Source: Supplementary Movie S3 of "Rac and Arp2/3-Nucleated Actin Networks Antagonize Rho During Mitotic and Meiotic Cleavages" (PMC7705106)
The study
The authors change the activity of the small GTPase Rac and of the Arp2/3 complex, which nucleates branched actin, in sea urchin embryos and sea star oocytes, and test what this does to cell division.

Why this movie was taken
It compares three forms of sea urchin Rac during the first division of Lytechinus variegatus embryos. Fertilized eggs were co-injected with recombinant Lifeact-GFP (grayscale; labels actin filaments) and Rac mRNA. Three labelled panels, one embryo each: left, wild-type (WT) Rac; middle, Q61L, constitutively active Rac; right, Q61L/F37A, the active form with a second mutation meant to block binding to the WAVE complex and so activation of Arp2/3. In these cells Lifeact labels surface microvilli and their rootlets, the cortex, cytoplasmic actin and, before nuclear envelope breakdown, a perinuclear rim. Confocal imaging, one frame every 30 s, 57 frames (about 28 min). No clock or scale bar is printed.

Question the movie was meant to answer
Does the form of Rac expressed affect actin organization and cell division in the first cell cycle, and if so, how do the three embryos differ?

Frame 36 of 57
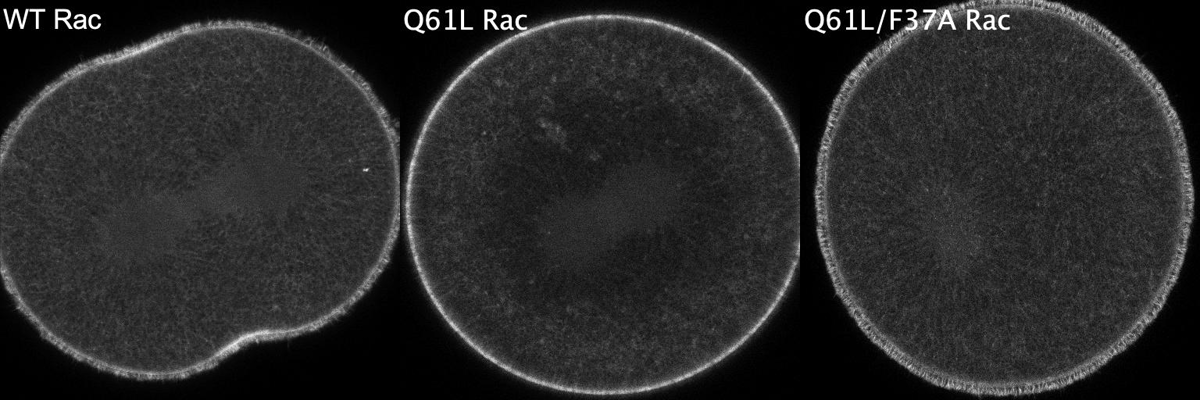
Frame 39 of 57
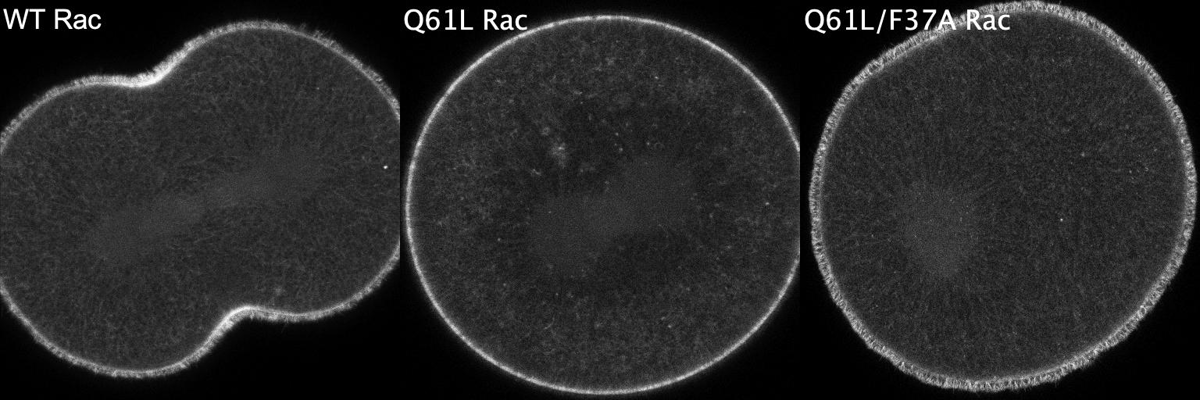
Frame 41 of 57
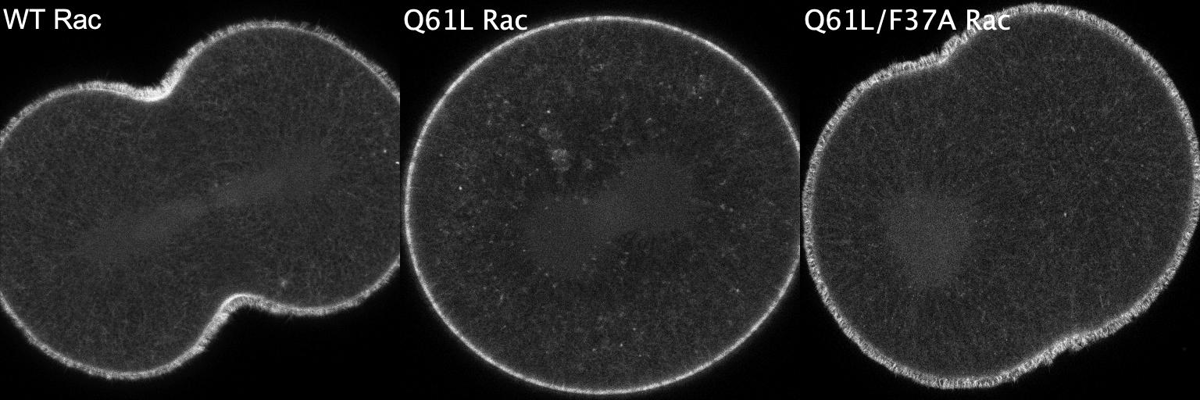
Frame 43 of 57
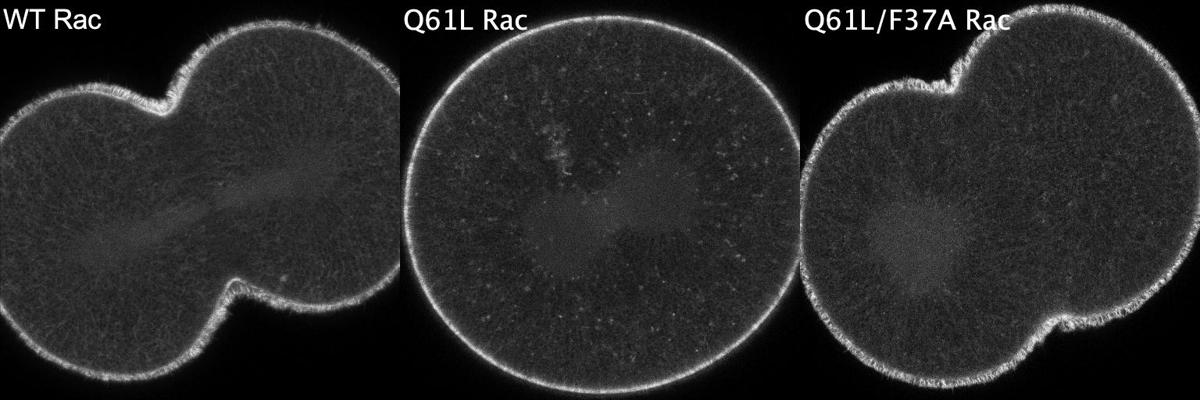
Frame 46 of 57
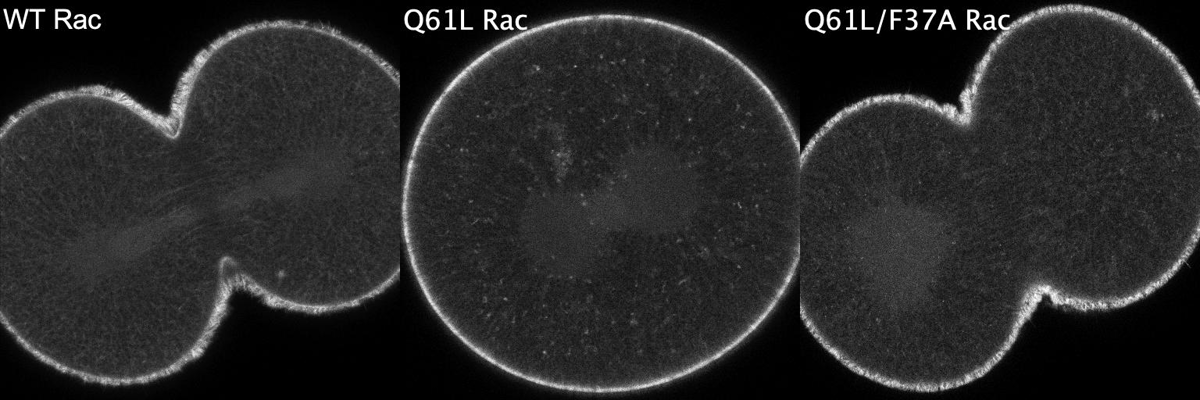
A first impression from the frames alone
Many actin puncta and short radial streaks appear only with WAVE-competent active Rac. As the cortical band reaches its dimmest, bright puncta appear throughout the Q61L cytoplasm, spread into the former dark halo and stay largely outside the aster lobes. By about frames 43-52 many look like short streaks pointing along the cell radius. WT and Q61L/F37A have few. Known work shows that Arp2/3 can build actin coats or comets on endosomes, so these could be actin-coated vesicles or macropinosomes, fragments of retracting rootlets, or actin asters nucleated by Rac that left the cortex. Their radial orientation suggests alignment with, or movement on, astral microtubules (inference). If they consume actin or Arp2/3 they may matter to the failed furrow.

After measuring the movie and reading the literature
Active Rac embryo fills with actin specks
In the one filmed sea urchin embryo carrying permanently active Rac, which failed to divide, about a hundred or more actin specks per image appeared in the cytoplasm around the time division should occur, while one embryo with normal Rac and one with a Rac mutant meant to be unable to switch on branched actin showed far fewer.

What cannot be tested comes first. There is one embryo per condition, no membrane or Arp2/3 label, no CK-666 movie of Q61L urchin embryos, and no other Q61L first-division movie. What the specks are, and whether Arp2/3 makes them, stays open.

After nuclear envelope breakdown a normal urchin egg fills with a fine actin meshwork that fades as the furrow forms. In the single Q61L embryo this meshwork is weaker, no furrow forms, and discrete bright specks fill the cytoplasm. Counts rise from 0-6 per frame in frames 1-19 to 41 at frame 37 and 142-145 at frames 49-52; WT stays at 3-16 and Q61L/F37A at 12-38. Noise-scaled counts keep a 12-30 fold excess over WT and 7-11 fold over F37A late in the movie. F37A is still about four times WT on the contrast count, partly from its nuclear rim and one cluster, so 'only' is too strong. A fixed-intensity count does not show the difference early, because it follows background texture.

Specks fill the former dark halo and are scarce in the asters, 1.9 against 14.6 per 10^4 px. Two parts of the first reading need correction. Specks begin as the cortical band dims, but most of the rise comes while it recovers. And elongated specks show no significant alignment with the radius or nearest aster (99 objects), although a looser set has a slight radial excess. Some look like hooks or rings. A faint radial background exists, but it is stronger in the C3 movie, which lacks specks. Microtubule alignment is unsupported, not excluded.

A quarter of specks have a partner within 3 px after 30 s and few after 2 min. They may disassemble, move, or leave the plane; fixed aggregates are unlikely.

Failure to divide is not sufficient, since the C3 embryo lacks the field. But the one other Q61L urchin movie, at third division, shows only faint dots and a few central foci. That counts against a general effect and makes an embryo-specific cause a serious rival.

The favoured account, inferred, is extra actin assembly driven by active Rac through an F37A-sensitive effector, possibly on small membranes. A membrane-free collapse of meshwork fits nearly as well. Specks hold 1.1-1.5% of interior signal, so bulk actin depletion is unlikely to explain the missing furrow.

The paper pictures the specks in Fig. 2C h-j, calls actin organization not grossly disrupted, and plots mean cytoplasmic actin only to anaphase onset. Related actin assemblies are known on mitochondria and in Rac-driven cups. Decisive test: several Q61L embryos with and without CK-666, imaged through telophase at 1-2 s with membrane and ArpC1 labels.

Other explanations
1) Condensed or collapsed cytoplasmic meshwork without membrane, about 0.25. For: onset with the small cytoplasmic actin peak and halo filling; early specks lie in patchy meshwork; S1 meshwork also yields detections. Against: specks keep increasing as mean outer cytoplasmic signal falls (46.1 to 36.3, frames 37-52). 
2) Peculiarity of this embryo (health, slower cycle, Lifeact dose, earlier puncture), about 0.3. For: n=1; S4 does not clearly repeat; panels differ in background at frame 1 (44/33/27 in WT/Q61L/F37A); slower cycle, nuclei clear only at 31:30 in Fig. 2C. Against: noise-scaled contrast with controls is large; nearly absent early in the same cell. 
3) Rootlet fragments, about 0.05. Against: specks rise while the cortex recovers and no inward motion is seen. 
4) Macropinosomes from the surface, about 0.05-0.1. Against: at frames 40-43 density is lowest near the surface (5.7 vs 11-13); sustained Rac activation blocks closure in macrophages. Not excluded without dextran. 
5) Focus, drift, compression, about 0.02: cell area varies <2%. 
6) Alignment or transport on astral microtubules: not supported, not excluded at 30 s. 
These overlap and do not sum to 1.

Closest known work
PMC7705106 (source; opened) is nearest: it pictures the specks in Fig. 2C but, in the passages read, does not describe or count them. What is left as new is the count, time course, aster avoidance and lack of clear radial alignment, in one embryo. PMC11076292 (opened, passages): Arp2/3-dependent actin clouds and randomly directed comet tails on mitochondria in metaphase HeLa cells; same: cell-cycle-timed cytoplasmic actin assemblies without set direction; differs: no active Rac, organelle identified, metaphase rather than anaphase onward. PMC4179697 (opened, passages): photoactive Rac1 assembles actin cups but blocks closure while active; differs: macrophage surface. PMC7759381 (opened, passages): asters, organelles and F-actin co-move in frog egg extract; no Rac-induced specks in those passages. PMC3236215, PMC4358339 (abstracts only): vesicle or pathogen actin comets after other perturbations. Ten title/abstract searches found no report in eggs, which is weak evidence of absence.

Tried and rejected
Fixed-intensity spot counts favoured WT because they follow background texture (e.g. frame 29: WT 881, Q61L 157 above 8 units); replaced by contrast and noise-scaled counts. Relative-contrast counts in S4 (161-369) and late S1 (up to 127) are dominated by noise and meshwork; on that measure Q61L in S3 would not stand out, so noise-scaled values are quoted across movies. First aster mask contaminated, redone as discs. Orientation: no significant radial preference, with a hint in the looser set; the texture measure does detect radial structure in S2. Radial motion: none, unreliable at 30 s. 'Turnover' narrowed to low positional persistence, because objects may leave the optical plane.

